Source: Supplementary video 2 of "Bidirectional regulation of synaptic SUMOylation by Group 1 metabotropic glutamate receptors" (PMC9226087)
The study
The authors use drugs, biochemistry and live imaging of cultured rat hippocampal neurons to test how mGlu1 and mGlu5 receptors affect where SENP1, an enzyme that removes SUMO from proteins, is found in dendrites.

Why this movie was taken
MGlu1 receptors can signal without an agonist. A living neuron expressing GFP-tagged SENP1 is filmed first in basal conditions, then with the mGlu1 antagonist JNJ16259685 (0.5 µM) and no agonist, then after washout. TTX is used to keep neuronal activity at basal levels. Single greyscale panel: brightness is GFP-SENP1 in a stretch of secondary dendrite, with its shaft and dendritic spines. Spinning-disk images, one optical slice, 0.033 Hz (about one every 30 s), played at 16 fps. The printed clock runs from 00:00:00 to 01:10:00 (70 min). No scale bar is visible in the frames seen.

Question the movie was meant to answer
Does blocking mGlu1 receptors without agonist affect the GFP-SENP1 signal in spines and shaft, and if so when, and what happens after washout?

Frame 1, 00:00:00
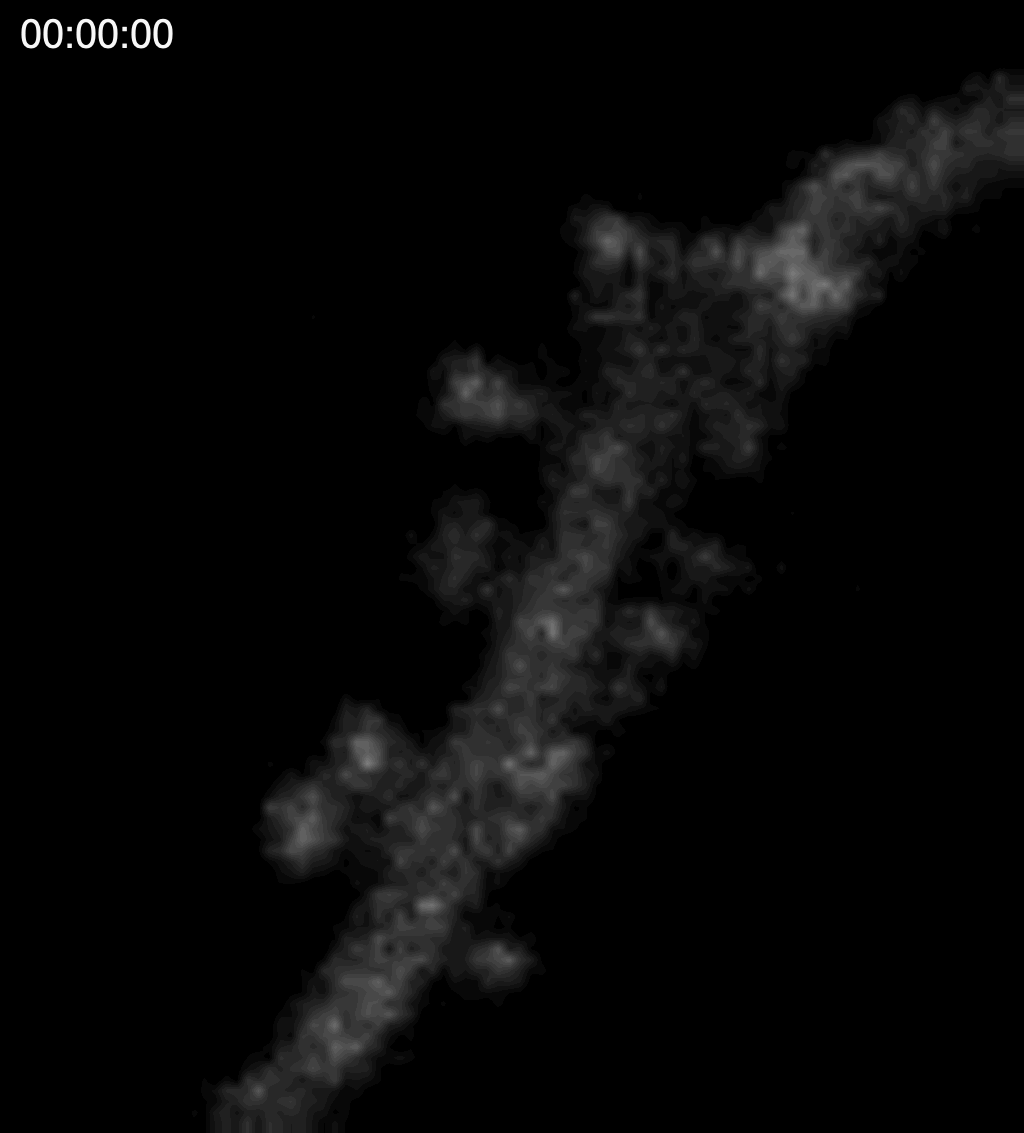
The dendrite is holding its basal distribution of SENP1, the protease that strips SUMO from target proteins and so opposes the conjugating enzyme Ubc9. GFP-SENP1 fills the shaft and also enters the spines, the small protrusions that receive most excitatory synapses. Several spine heads on both flanks are about as bright as the neighbouring shaft, so the enzyme already has access to postsynaptic compartments without any added drug. The signal is grainy and uneven: some heads are much dimmer than others, and one swelling where the dendrite bends is brightest. Part of this may reflect how much of each structure lies within the single optical slice, rather than enzyme concentration.

In other work, SENP1 exchanges between shaft and spines, and its residence in a spine depends on how fast it enters, leaves and is retained there. mGlu1, a Gq-coupled receptor, usually sits around the edge of the synapse and can signal through phospholipase C and protein kinase C even without glutamate. With TTX silencing action potentials, adding JNJ16259685 will test whether that agonist-independent signalling helps set SENP1 levels in spines. If it does, spines should change relative to shaft during blockade, and perhaps recover after washout. One frame shows only the starting state, not exchange.

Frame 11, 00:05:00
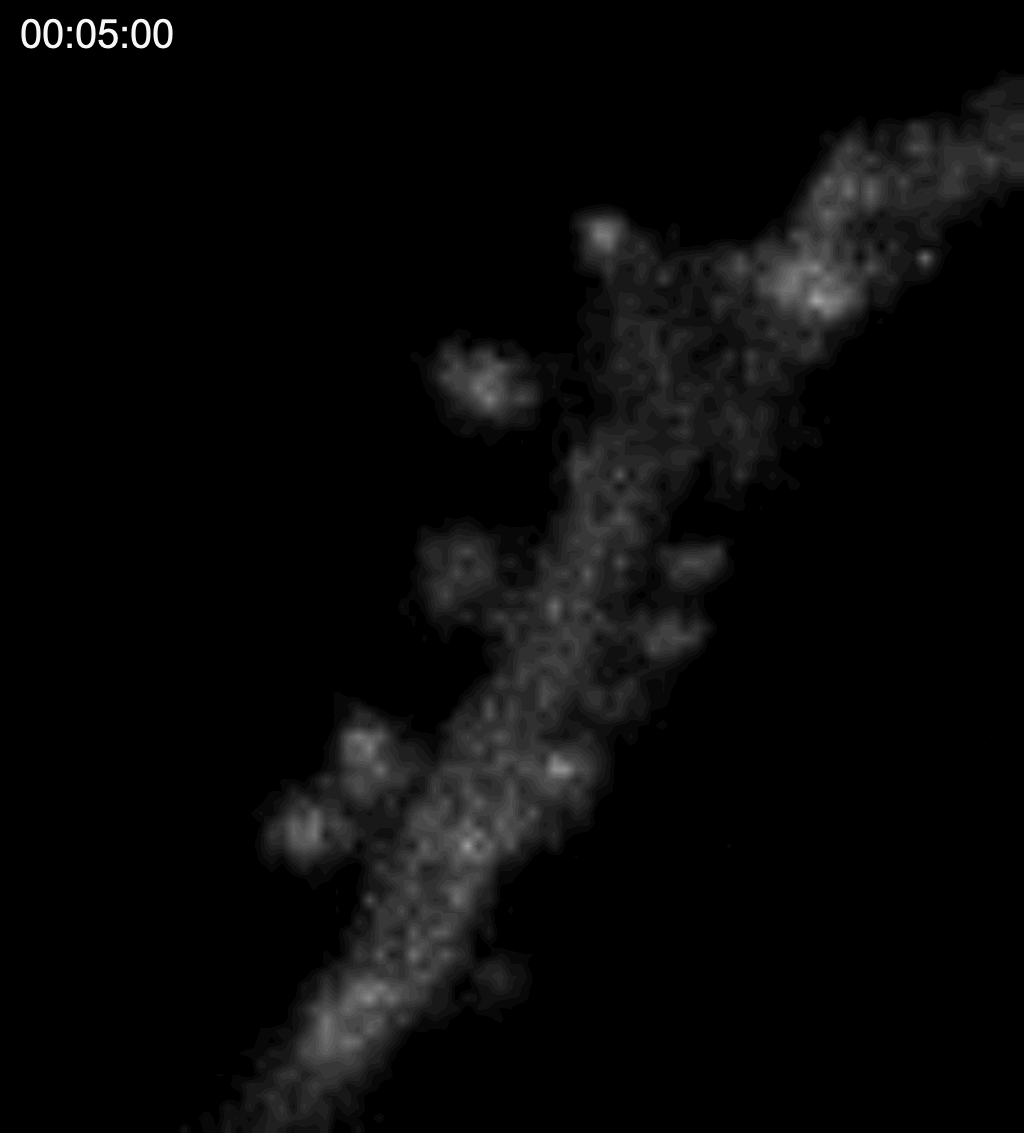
The dendrite is keeping most of its SENP1 distribution close to steady over these five minutes, but two heads on opposite flanks already gain signal before any drug. The large left-flank head rises by roughly a fifth, and the small upper mid-right head by about half as it fills out, while the shaft and the other left-flank heads show no matching change. Either more SENP1 is entering these spines than leaving, or the heads are growing or moving into the optical slice. Total fluorescence cannot show how fast molecules exchange. Brightness in the remaining heads and in shaft patches rises and falls without a lasting trend.

One small spine low on the right flank goes the other way: its head fades, mostly in the second half of the interval, and is now about half as bright. It may have lost SENP1 or shrunk, but a small head tilting out of the slice would look the same. The heads also shift and change outline slightly, probably through actin turnover, which continues without action potentials. No drug is marked, so these drifts are basal behaviour, and any antagonist effect must exceed them.

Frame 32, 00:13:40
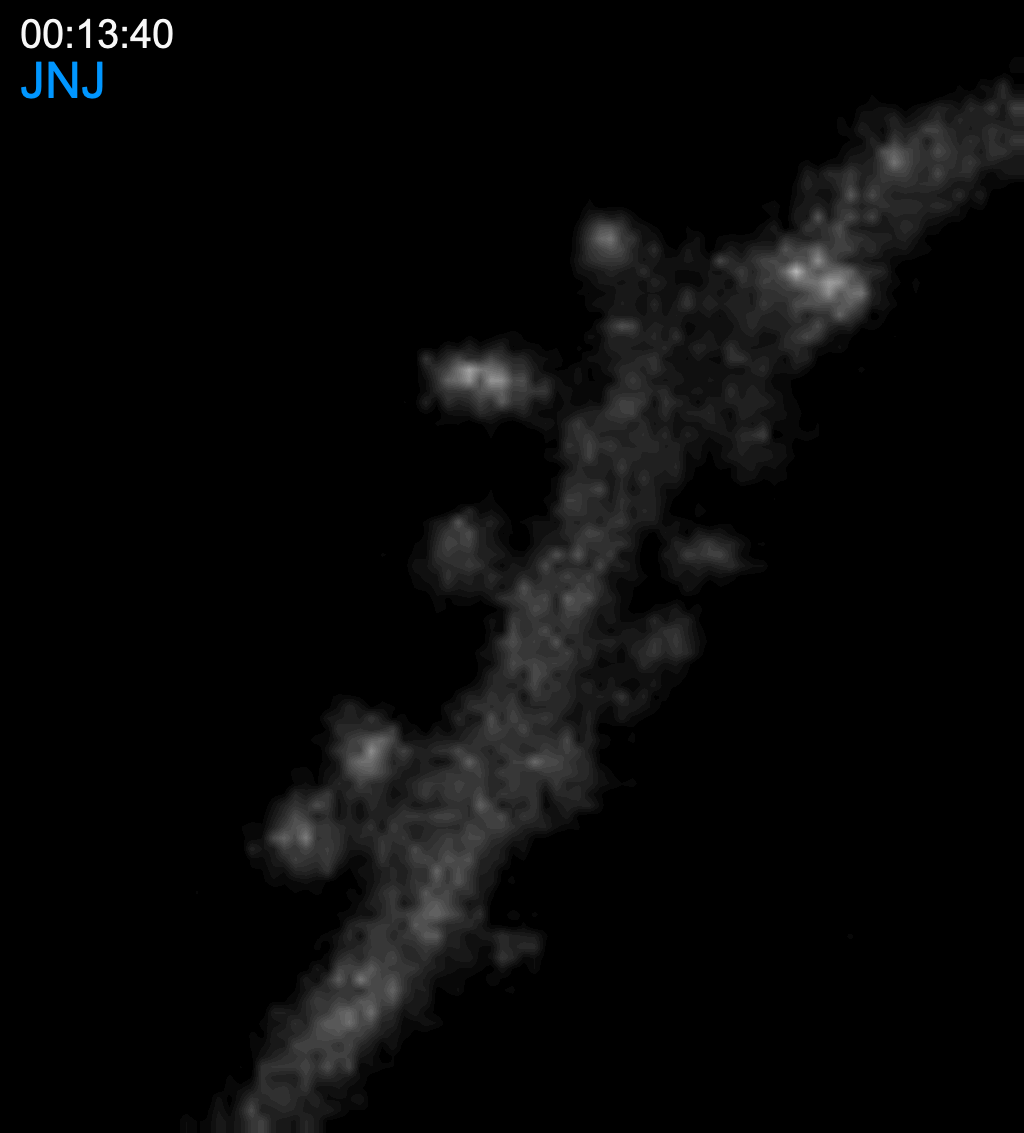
The antagonist is now on: JNJ is marked from 00:10:00, so the neuron has had 3 min 40 s of mGlu1 blockade, and the spines have not yet shifted together in SENP1 content. JNJ16259685 is a potent non-competitive mGlu1 antagonist (PMC2656819) and may quiet agonist-independent Gq signalling. Any effect on SENP1 would probably lag, because downstream phosphorylation must decay and the enzyme must then redistribute between spine and shaft.

The large left-flank spine, beside the upper shaft, stayed level from 00:05:00 to 00:10:00 and then brightens by about a third by 00:13:40, while the shaft next to it does not. It may be retaining more SENP1, but it had also gained signal before the drug, and its head changes shape, so movement within the optical slice could contribute. The upper mid-right head does the reverse, falling back to near its starting signal, so its earlier gain was not lasting. The other left-flank heads keep roughly their basal signal. The low-right spine fades further before the drug and then stays faint but present. A single responder does not yet establish a drug effect.

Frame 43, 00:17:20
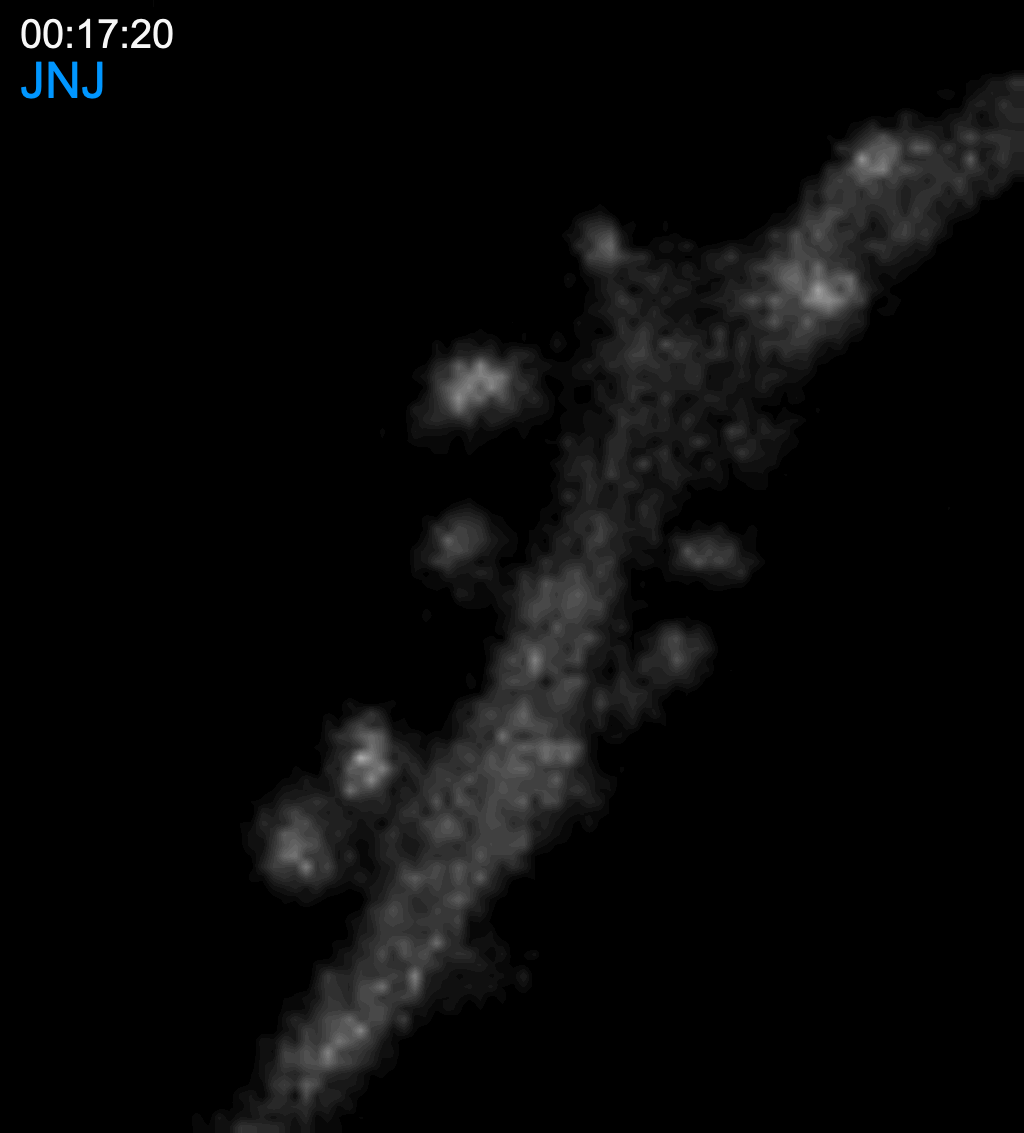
After 7 min 20 s of mGlu1 blockade, the dendrite still shows no shift of SENP1 common to all spines, but a second head now holds more than its basal signal. The lower head of the lower-left pair has climbed to about a fifth above its level before the drug, while its upper partner, the mid-left head and the shaft have not. The large left-flank spine has stopped brightening: its head rounds up from an elongated shape and stays about a third above basal, so its gain is kept without growing further.

Two small spines behave differently. The one at the top of the bend nearly fades by about 00:16:00, then partly returns, which fits head movement through the optical slice better than steady SENP1 loss. The faint low-right spine becomes barely distinguishable, through shrinkage, tilting or loss of enzyme.

The two brighter heads could be starting to retain more SENP1 as downstream phosphorylation decays. With most heads unchanged, local growth or movement into the slice is as likely.

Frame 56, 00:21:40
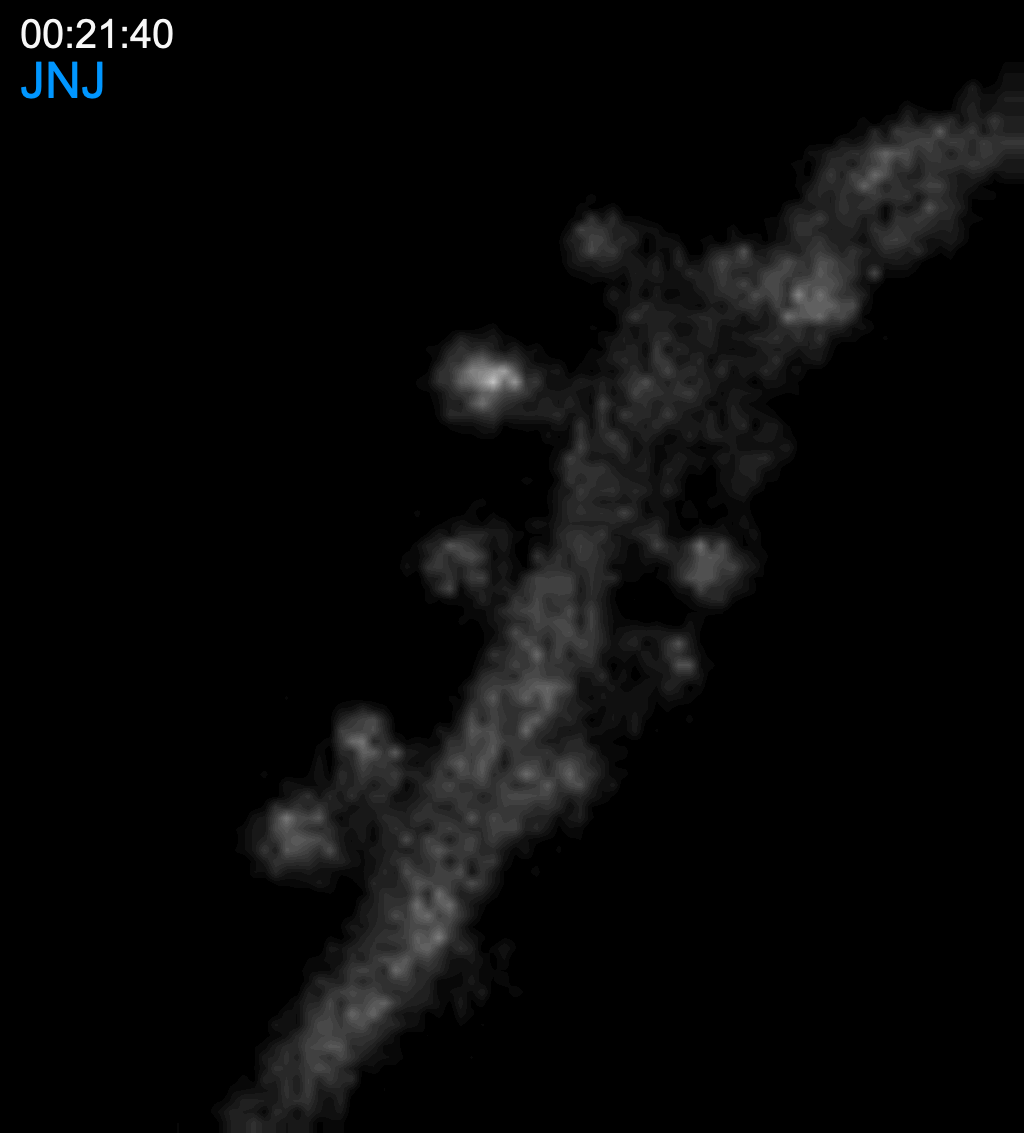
After 11 min 40 s of mGlu1 blockade, individual spines are changing their SENP1 signal in different directions, and the main event is a gain in one of them. The upper mid-right head rounds from a flattened shape into a fuller one and ends at nearly twice its basal signal, while its lower neighbour dims from about 00:20:20 and ends as a small remnant. Both sit on the same short stretch of shaft, so a change in shaft supply is an unlikely cause. Local retention of SENP1 could differ, but actin-driven growth, reshaping or tilting through the optical slice could also account for it.

The lower-left pair weakens: its upper head slips a little below basal and its lower head gives back most of its recent gain. The large left-flank spine stays about a third above basal, so uniform bleaching alone would not explain the pattern. The spine at the bend changes from a pointed protrusion to a rounded, dim head, supporting movement rather than steady enzyme loss. Any effect of removing tonic mGlu1 signalling is not yet separable from this spine-to-spine variation.

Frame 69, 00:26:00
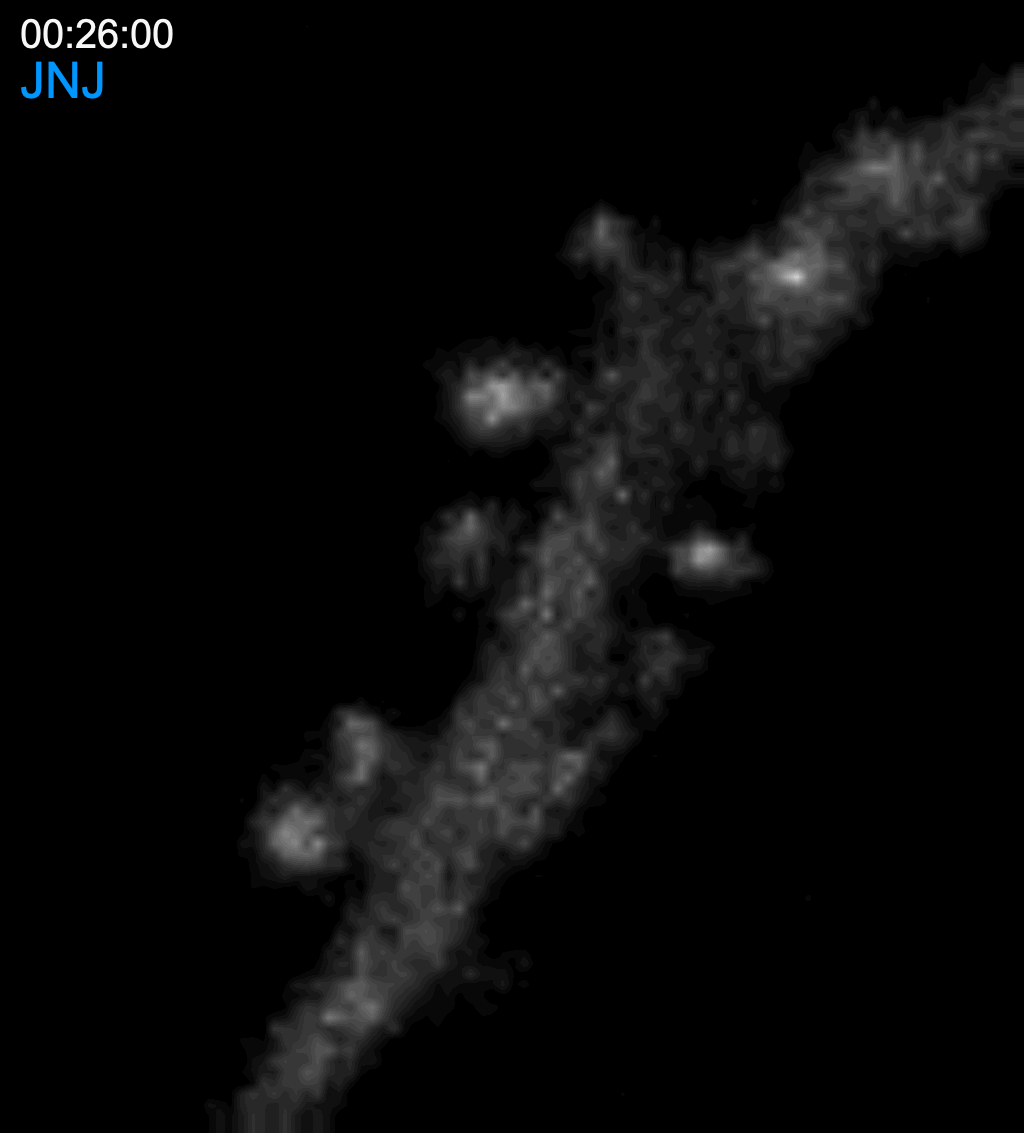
After 16 min of mGlu1 blockade, SENP1 signal is building up in some spines relative to a steady shaft. The upper mid-right head holds about twice its basal signal throughout the interval, and the large left-flank head about one and a half times. The lower head of the lower-left pair reaches a similar gain by 00:26:00, although it was weak again around 00:24:40. These heads lie on both flanks, so a simple tilt of the dendrite would not raise them together.

Within that gain, heads keep reshaping. The upper mid-right head flattens and its signal concentrates into a small bright core, with a brief dip around 00:24:00. The lower mid-right spine persists as a dim, wider head, so its shrinkage to a remnant was reversible, but it stays below basal. The mid-left head and the upper head of the lower-left pair remain near basal.

SENP1 entry therefore appears to exceed exit in a subset of spines, or those heads are growing or rising into the optical slice. The timing would suit a slow response to losing tonic mGlu1 signalling, but one head had begun to gain before the drug.

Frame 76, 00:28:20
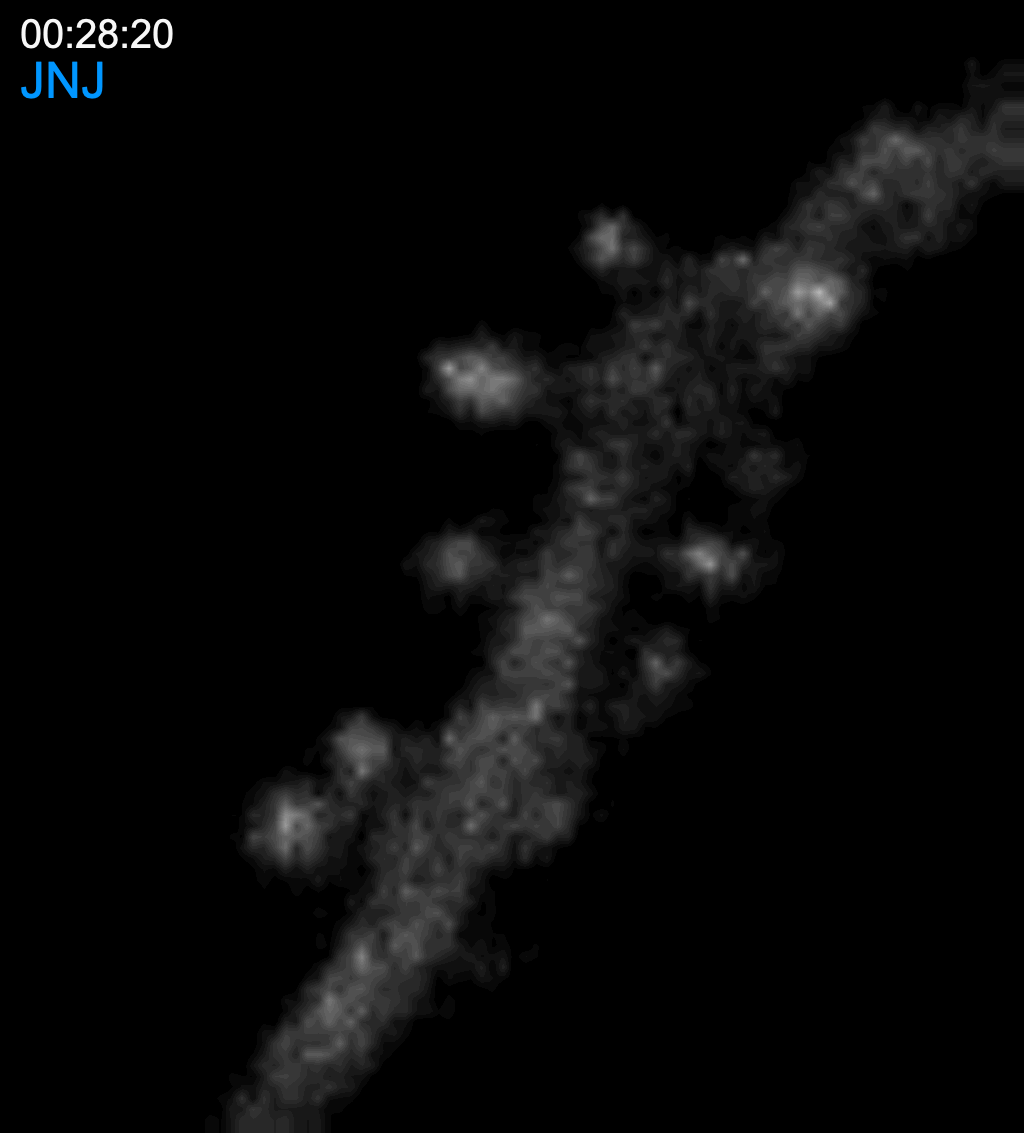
After 18 min 20 s of mGlu1 blockade, the spines that gained SENP1 signal keep it without adding more in this interval, and the nearby shaft shows no matching loss. The upper mid-right head stays at about twice basal, the large left-flank head at about 1.4 times, and the lower head of the lower-left pair about a quarter above. The clearest local change is in the small spine at the top of the bend: its head becomes compact and brighter by about 00:27:20, then partly dims again while staying distinct from the shaft. This fits reversible head reshaping or movement into the optical slice better than steady SENP1 capture.

The bright swelling at the bend changes from a bright core within a broad signal to a rounder body, so it may be a spine head lying over the shaft, though a SENP1-rich patch of shaft would look similar. The upper mid-right spine loses its compact core within 20 s, partly regains it, then broadens, around a total that hardly changes.

Reshaping therefore redistributes signal within heads from minute to minute, on top of a slower gain that has now lasted several minutes.

